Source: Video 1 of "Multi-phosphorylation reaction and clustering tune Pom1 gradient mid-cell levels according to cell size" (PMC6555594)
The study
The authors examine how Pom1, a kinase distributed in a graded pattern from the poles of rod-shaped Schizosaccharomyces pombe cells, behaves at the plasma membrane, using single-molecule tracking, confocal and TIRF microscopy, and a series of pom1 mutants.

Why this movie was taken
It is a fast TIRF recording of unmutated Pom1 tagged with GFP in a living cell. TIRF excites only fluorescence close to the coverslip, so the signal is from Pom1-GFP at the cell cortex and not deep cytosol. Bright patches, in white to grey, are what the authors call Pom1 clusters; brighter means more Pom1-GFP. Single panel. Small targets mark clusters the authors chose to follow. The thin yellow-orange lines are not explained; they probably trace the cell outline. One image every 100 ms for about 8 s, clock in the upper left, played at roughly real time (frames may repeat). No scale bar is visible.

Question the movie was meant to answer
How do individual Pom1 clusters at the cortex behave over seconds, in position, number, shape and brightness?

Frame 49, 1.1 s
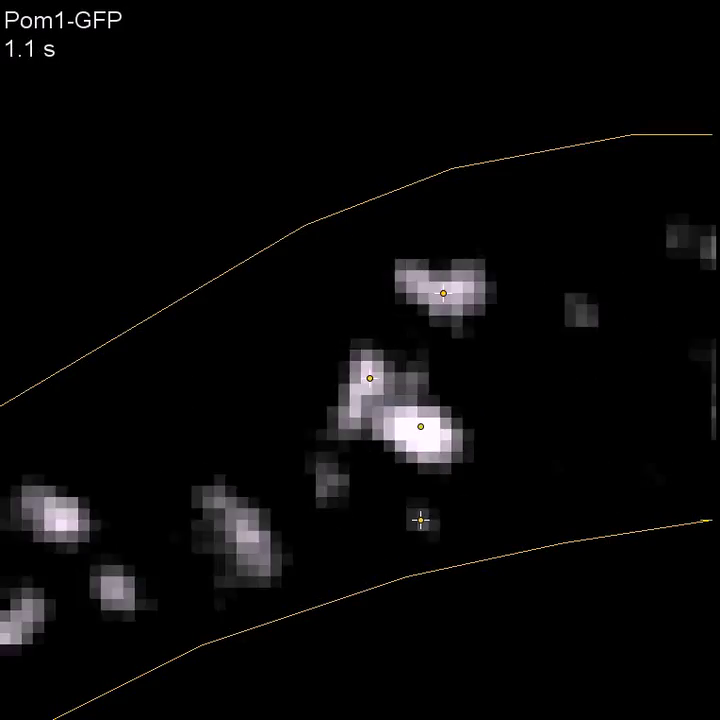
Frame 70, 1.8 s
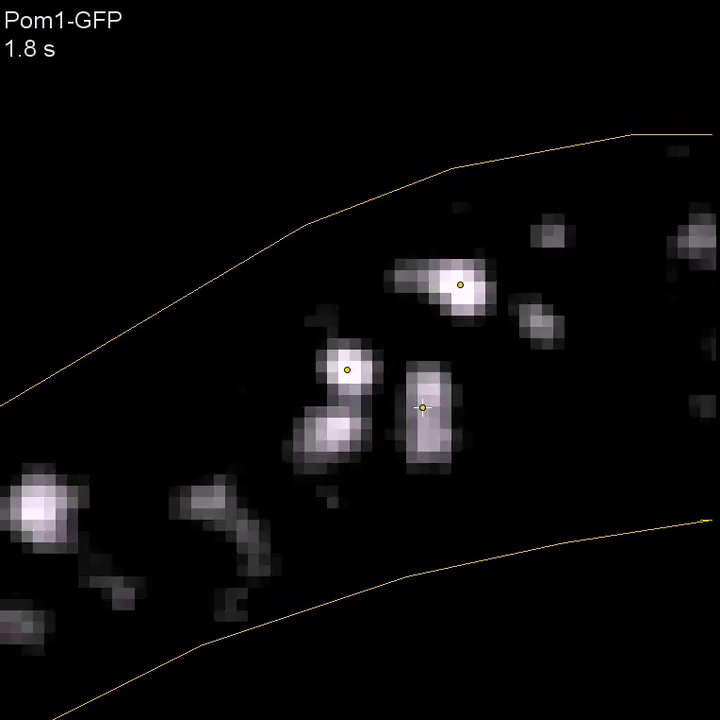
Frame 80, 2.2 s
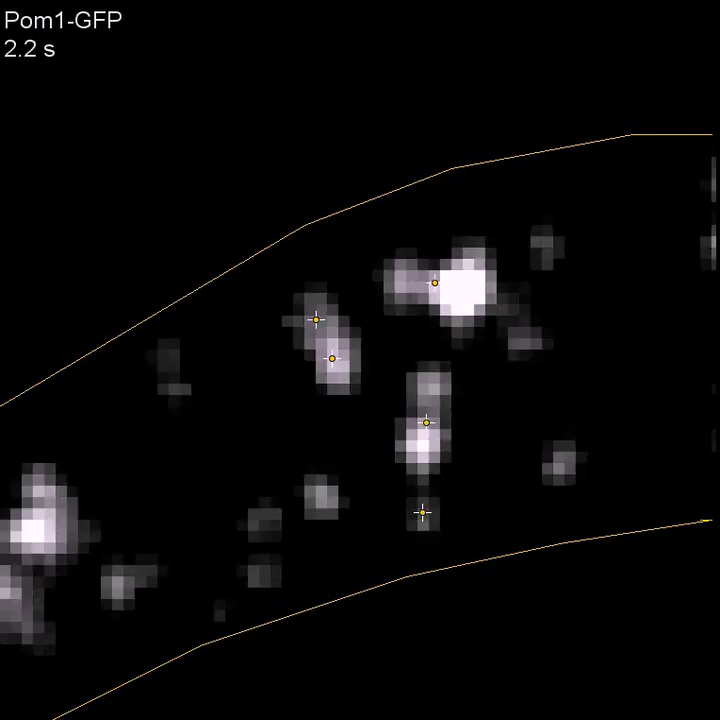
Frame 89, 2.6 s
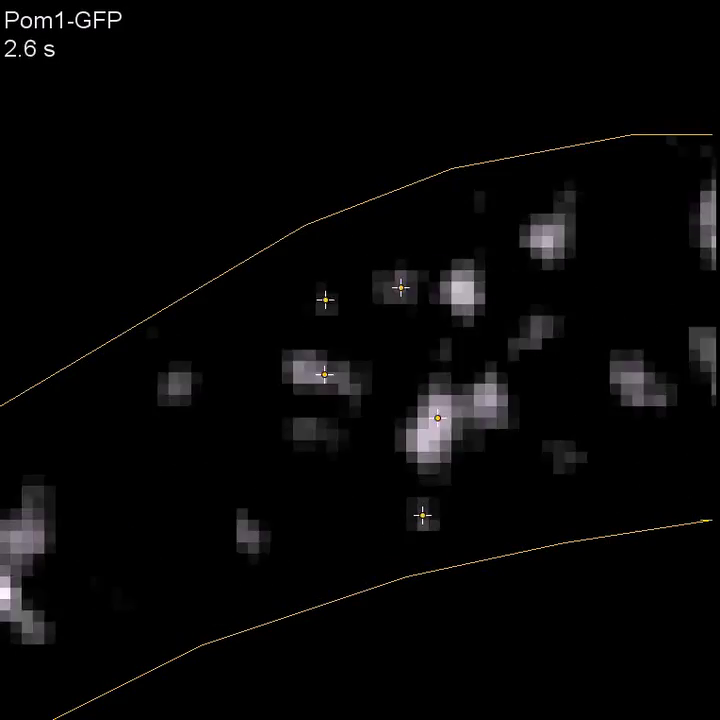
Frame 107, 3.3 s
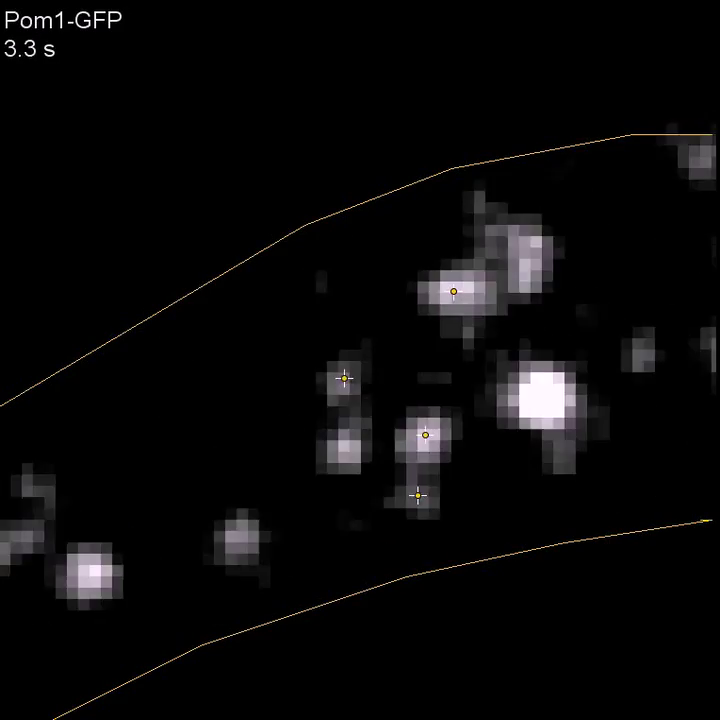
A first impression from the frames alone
Apparent splits and fusions of the upper body may be two persistent sites filling and emptying. Seen: two peaks occupy similar positions at about 1.0, 1.9, 2.6, 3.0, 4.1-4.3, 6.0-6.4 and 6.9 s, with a single peak, even bar or larger body in between. Thus several events described in the notes as split candidates resolve into nearly the same pair of places. The pair also appears to sit farther apart late (by roughly a third to a half in the sampled images) than early. Inference: two neighbouring retention sites, bridged when both are full, explain repeated splitting and merging more simply than physical fission of one cluster; the late widening could be slow movement of one site or changed identity. This would alter how split and merge counts are interpreted.

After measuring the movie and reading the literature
Pom1 patch: two neighbours, or one splitting?
For about two seconds of this movie, a patch of the kinase Pom1 that the authors describe as splitting and fusing looks more like two neighbouring spots changing brightness where they sit, but the movie cannot rule out one patch truly dividing, and the idea fails before and after that time.

First, the limits. Whether one Pom1 cluster physically divides could be settled by marking one half, which this movie cannot do. The tests I could run favour neighbouring bodies for part of the sequence, but do not exclude fission.

Pom1 forms patches at the fission yeast cortex. The source paper describes the upper patch in Video 1 as splitting, merging and splitting again; the first reader suggested two lasting places that fill and empty.

I rebuilt the 79 native images and fitted PSF-sized peaks. At 2.0-3.0 s, 11 of 11 images have peaks at x=35.0 and 40.5 px, about 0.46 µm apart, while the right one varies six-fold in brightness. Both are present from 1.9 s, before the split the paper times at 2.8 s "(or even sooner)". At 1.0-3.0 s two fixed places describe the signal better than one free body (0.847 against 0.803) with half the parameters. The summed signal is far from constant.

The rest is mixed. Before 1.0 s the body lies between the later places. At 3.0-3.3 s signal appears to pass from left to right at nearly flat total, a plausible true merger. Then a third body joins; the later gap, about 30% wider, is probably a hand-over to it. Over 1.0-4.2 s one free body fits slightly better. Simulated fission with one pinned half fits two fixed places well too. Left and right brightness correlate weakly and positively, which is not what independent sites predict either.

Across four movies, 129 of 217 apparent splits put the new daughter where a peak had been 0.3-2 s earlier, against 17-23% at rotated spots. Requiring 0.3 s absence leaves 61 of 135, against 15-24%, clear only in Video 4 (p=0.009; others 0.06-0.16). Simulated fission also scored 33-89%. A better discriminator, the parent sitting at one daughter rather than midway, favours neighbours in Videos 1, 3 and 4, not Video 2; asymmetric budding would mimic it. Video 1 signals fade with little spread; Videos 3 and 4 spread more. Places dark for 0.8 s relit in only 2 of 23 cases, so lasting empty sites are not supported.

The source reports dimming, recombination and one same-place reappearance; its other TIRF figures do not test positions. The nearest paper opened, PMC6524964, already reports clusters confined in microdomains.

Conclusion: observation partly confirmed, interpretation partly supported for about two seconds of one body. What remains new is a caution that apparent splits need not be fission; the mechanism is untested.

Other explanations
(a) True fission/fusion or exchange between halves, about 0.3 as main cause over the sequence. For: at 3.0-3.3 s left falls 120 to 29, right rises 117 to 177, a component appears at x≈38 and the summed signal is about flat (43-50); one body at 0.9 s becomes a pair at 1.0 s; pinned-half fission simulations resemble the data. Asymmetric budding would also leave the parent at one daughter. Against: both peaks present from 1.9 s, unconserved total at 1.0-3.0 s.
(b) Pre-formed clusters binding and releasing while confined in place: not separable from refilled sites here, and closest to published work. It is a molecular version of the best explanation, not a competitor to it.
(c) Threshold, clipping and about 3-px blur: contribute to individual split calls (about 0.8), because a dim constant neighbour can drop below detection; requiring 0.3 s absence lowers the earlier-occupancy share from 59% to 45%.
(d) Drift, focus or lamp flicker as cause of the V1 pair: below 0.05. Correlation peak stays at zero shift to 4 s in V1, (0,1) px at 5.5 s. Small later shifts exist in V2 (1 px), larger in V3 (3-4 px at 4-5.5 s), so drift or displacement is not excluded there.
(e) Late widening by slow movement of one site: about 0.3; neighbour hand-over preferred but inferred.

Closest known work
PMC6524964 (Allard et al. 2019, opened in passages). Same: Pom1 clusters bind and release with minimal lateral diffusion, "confined within microdomains" in cells. Different: tracked dwell and displacement; in passages read, nothing on reinterpreting splits and merges. Their D is 0.134 µm²/s against about 0.001 here for bright persistent bodies in V1; not comparable directly (mine is biased to bright bodies over seconds, theirs is the initial slope of tracks).
PMC6555594 (source, opened): same events called splitting and merging.
What is left as new: a per-event caution that a split in this movie can be two bodies already present, with counts.
Saunders et al. 2012: search found no open copy, known only as cited. PMC4547846: seen in search, not opened.

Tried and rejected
Two fixed places for the whole movie: rejected before 1.0 s and after 3.1 s.
Earlier occupancy of the daughter's place as proof against fission: rejected as proof after control simulations; true fission scored 33-89% and a strict test weakened it. My flicker simulation scored 97-100%, well above the data (48-62%), so the data lie between the two.
First right-peak track jumped onto the left peak; redone.
Refilling after darkness: for gaps >=0.2 s 16-33% vs 1-9% control in four movies; >=0.4 s mixed (V1 3/15, V2 2/14, V3 0/9, V4 3/9 by rounded rates); >=0.8 s 2 of 23. Lasting empty sites not supported.
Global flicker as cause: rejected in V1.
Limits: one movie for the pair, display-processed 8-bit data, few simulation runs (2-5 each), overlap and saturation heavy in V4, simulated fission geometry is my choice.

